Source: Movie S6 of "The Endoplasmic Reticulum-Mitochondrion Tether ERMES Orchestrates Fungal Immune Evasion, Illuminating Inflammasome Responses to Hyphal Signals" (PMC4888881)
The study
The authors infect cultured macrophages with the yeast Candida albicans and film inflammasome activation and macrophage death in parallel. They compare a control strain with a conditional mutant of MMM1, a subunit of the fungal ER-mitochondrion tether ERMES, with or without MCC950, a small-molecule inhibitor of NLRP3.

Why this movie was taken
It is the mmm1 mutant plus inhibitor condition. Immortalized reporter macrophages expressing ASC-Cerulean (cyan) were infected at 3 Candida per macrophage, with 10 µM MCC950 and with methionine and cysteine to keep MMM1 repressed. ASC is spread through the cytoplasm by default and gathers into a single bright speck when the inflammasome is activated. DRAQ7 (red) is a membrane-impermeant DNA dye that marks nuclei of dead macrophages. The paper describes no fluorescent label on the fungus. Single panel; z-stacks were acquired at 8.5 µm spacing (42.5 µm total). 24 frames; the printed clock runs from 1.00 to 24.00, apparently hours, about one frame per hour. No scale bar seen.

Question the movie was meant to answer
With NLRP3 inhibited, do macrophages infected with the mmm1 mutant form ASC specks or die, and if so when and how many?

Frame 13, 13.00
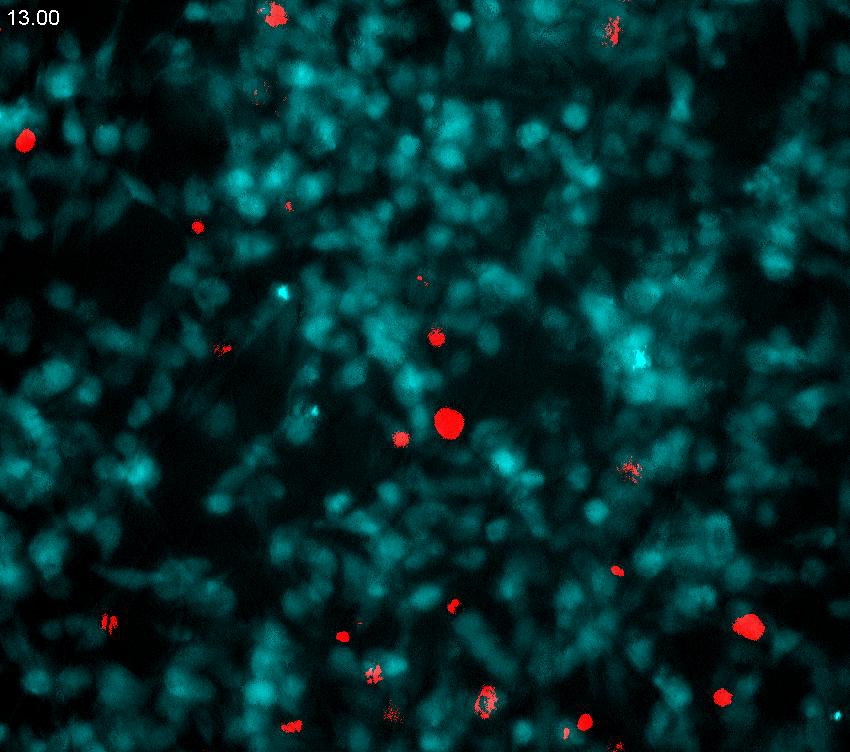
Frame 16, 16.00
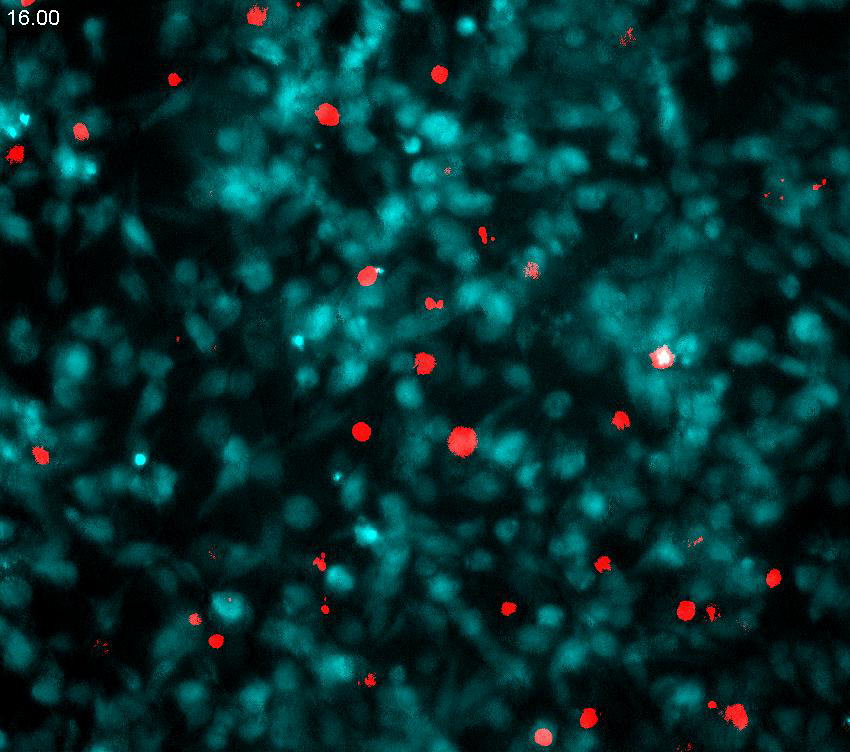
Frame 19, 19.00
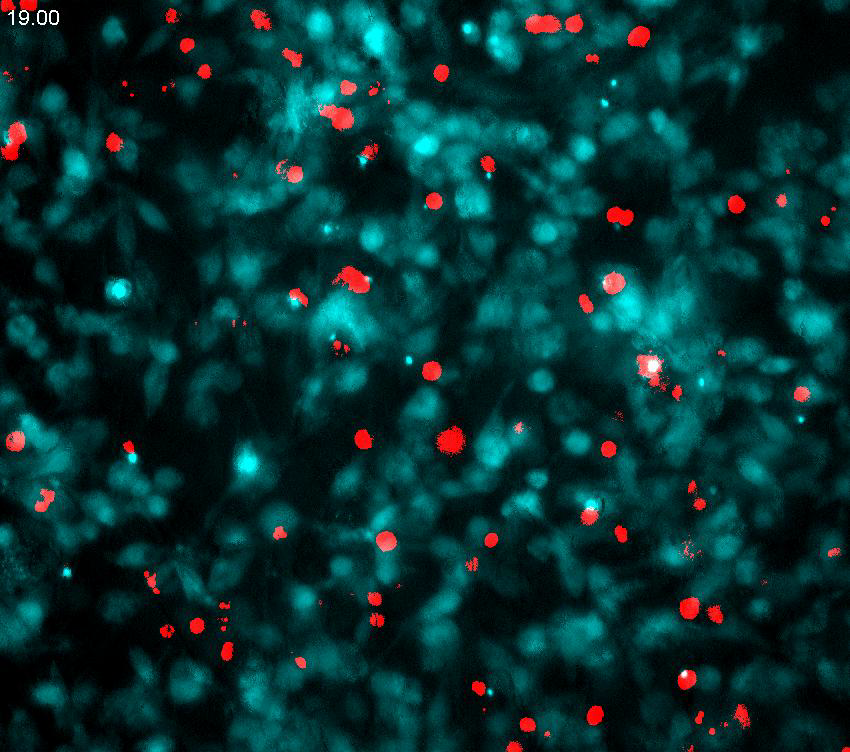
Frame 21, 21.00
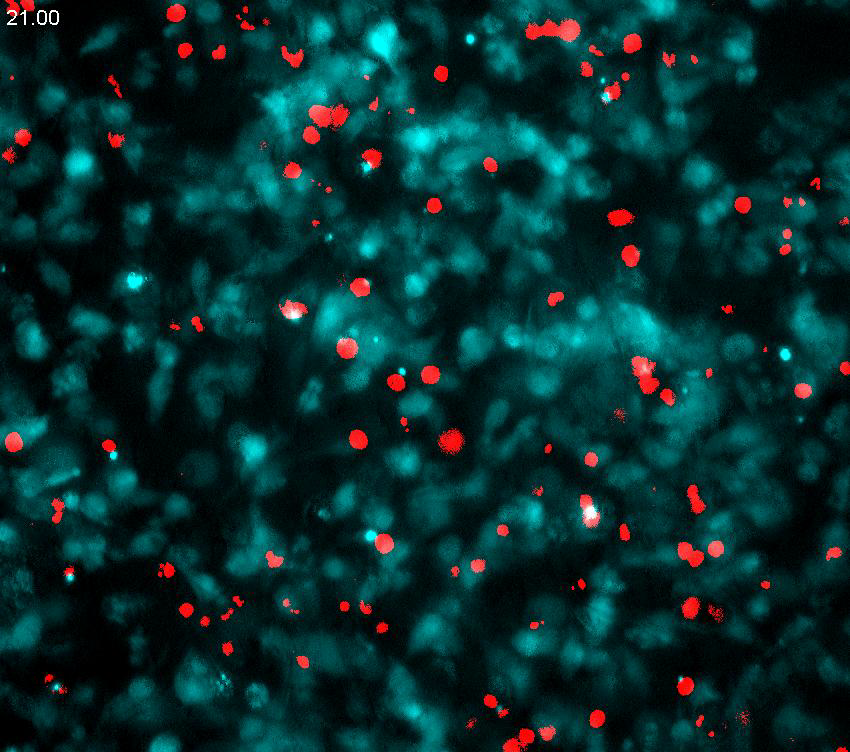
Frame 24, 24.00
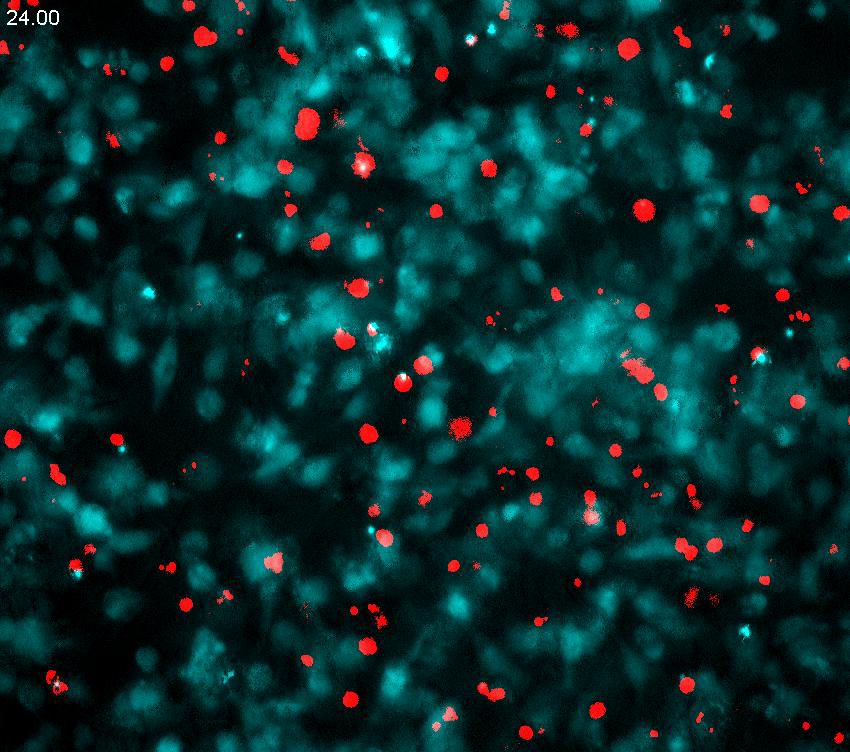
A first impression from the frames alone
Specks that escape MCC950 are seen with the mmm1 mutant but almost absent with the control strain. Compact ASC signals reach about 25 to 30 here. The notes give at most two in the companion control-strain movie with the same inhibitor, where DRAQ7 objects exceed 300. So residual specks do not simply scale with how many macrophages die. The mutant may push NLRP3 past this dose, or expose a ligand that reaches another sensor, perhaps through its altered cell surface or organelle state. The rival reading is survivorship: the control strain may kill macrophages by another route before they can assemble a speck.

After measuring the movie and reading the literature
Leftover specks appear after control cells die
With an NLRP3-blocking drug, macrophages infected with the slow-killing Candida mutant gain a few late inflammasome specks and those infected with the control strain do not, but the paper already plots this, killed yeast gives about half as many, and most of the mutant's specks appear when the control field is already over 90% dead; the cause is untested.

The decisive tests cannot be run here: there is no NLRP3-knockout reporter, fresh-inhibitor arm, heat-killed movie or replicate field. What follows separates what is seen from what is inferred.

Seen. Macrophages with an ASC reporter were infected while MCC950 blocked NLRP3. With the mmm1 mutant, compact ASC specks stay at 0-3 per frame to hour 12 and reach 20-25 by hours 18-24. With the control strain they never exceed 6 and fall to 1-3, although about 400 DRAQ7 objects accumulate. The same detector finds up to 134 and 67 in the uninhibited movies. The contrast survives four thresholds and brightness scaling. The first reader was right that residual specks do not scale with death.

Timing narrows the meaning. In hours 1-11 the control field has no fewer persistent new specks than the mutant: 8 against 1, or 5 against 1 with scaled thresholds. This early excess is fragile: 3 against 0 at three frames' persistence. In hours 12-24 the mutant has 42 and the control none. Of those 42, 34 begin when the control field is at most 7% alive, so few cells remained to make specks.

Survivorship alone is not proven sufficient. At the mutant's rate per living cell, 1.8-4.6 late events were expected in the control field and none was seen (P 0.01-0.16). About 3 of the 8 mutant events at hours 12-16 look unconvincing by eye.

Figure 4A already plots the contrast from three experiments: about 3.8% specks for mutant plus inhibitor at 24 h and 0.5% for control plus inhibitor. It also shows heat-killed Candida drifting to 2.0-2.4% with almost no death. About half the residue therefore needs no live mutant. Above that, the residue is about 7% of the mutant's uninhibited response; the control's at hours 9-11 is about 3-8% of its own, read by eye. In the single movies the ratio is higher for the mutant, 42/209 against 8/119, which counts against equal leak. The paper's statistical tests on inhibited strains stop at 9 h.

Inferred, at about 70%: background specks, a small inhibitor leak from a large NLRP3 response, and death of the comparison cells. The first reader's 'past this dose' option fits the leak; the second-sensor option has no direct support. Candida Als3 can assemble ASC through caspase-8, but that is not evidence about mmm1. AIM2 is awkward because the same drug at 50 uM stopped AIM2 specks.

Nothing observational is left as new beyond the source paper. Its text calls the block almost complete and does not discuss the residue; that explanation remains open.

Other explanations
A. Another sensor (AIM2, NLRC4, caspase-8), about 7%. For: about 1.8 points above heat-killed+MCC950, 20% movie ratio, zero late S4 events. Against: paper finds the burst almost entirely MCC950-sensitive; similar residual fractions in the plotted means. Untested. CRID3 (MCC950) at 50 uM was reported to block AIM2 specks too (PMC3245271), which makes AIM2 awkward, though the dose here is 10 uM. B. NLRP3 leak or drug decay alone, without background: about 10%; heat-killed curve speaks against leak as the whole. C. Survivorship alone: about 10%; explains h17-24, but h12-16 shows 8 S6 events (about 5 convincing by eye) v 0 S4, about 1.3-3.1 expected before removing unconvincing events. D. S4 specks formed and vanished: unlikely alone; S3 keeps 28 of 67 at h24, one S4 speck lasts h10-24, though the paper notes some loss after death. E. Display, focus or compression: unlikely; scaled thresholds agree, images are extended-depth projections. F. Dead-cell remnants: a minority; 6 of 20 S6 detections at h24 touch DRAQ7.

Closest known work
Nearest: PMC4888881 (opened, source), same contrast plotted in Fig. 4A; what is left is only the explanation of the residue, which neither paper nor movie tests. PMC3245271 (opened by passages): CRID3 stops NLRP3 and AIM2 ASC specks, not NLRC4 caspase-1 processing; no Candida. PMC11821908 (opened by passages): Candida Als3 drives ASC oligomerisation via caspase-8, MCC950 only partly lowers Als3-induced IL-1beta; not mmm1, not late specks. PMC6106084 (opened by passages): Candida mutants scored in ASC-Cerulean macrophages at 4 h; no MCC950 passage returned. PMC6189146 (opened by passages): Candidalysin activates NLRP3 but lyses phagocytes independently of it; may relate to control-strain death without specks. PMC6762198 (abstract only): MCC950 targets the NLRP3 NACHT domain.

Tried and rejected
Low-threshold peak counting counts cytoplasmic texture; rejected. First strict script returned nothing, rewritten as a check. Display-scale artefact rejected. Speck loss after death rejected as sole cause. Survivorship as sole cause not established. The early excess in S4 shrinks with scaled threshold or longer persistence, so it is kept only as 'no fewer than the mutant'. Movies S1 and S2 not opened: no ASC reporter. Searches cover open papers only.

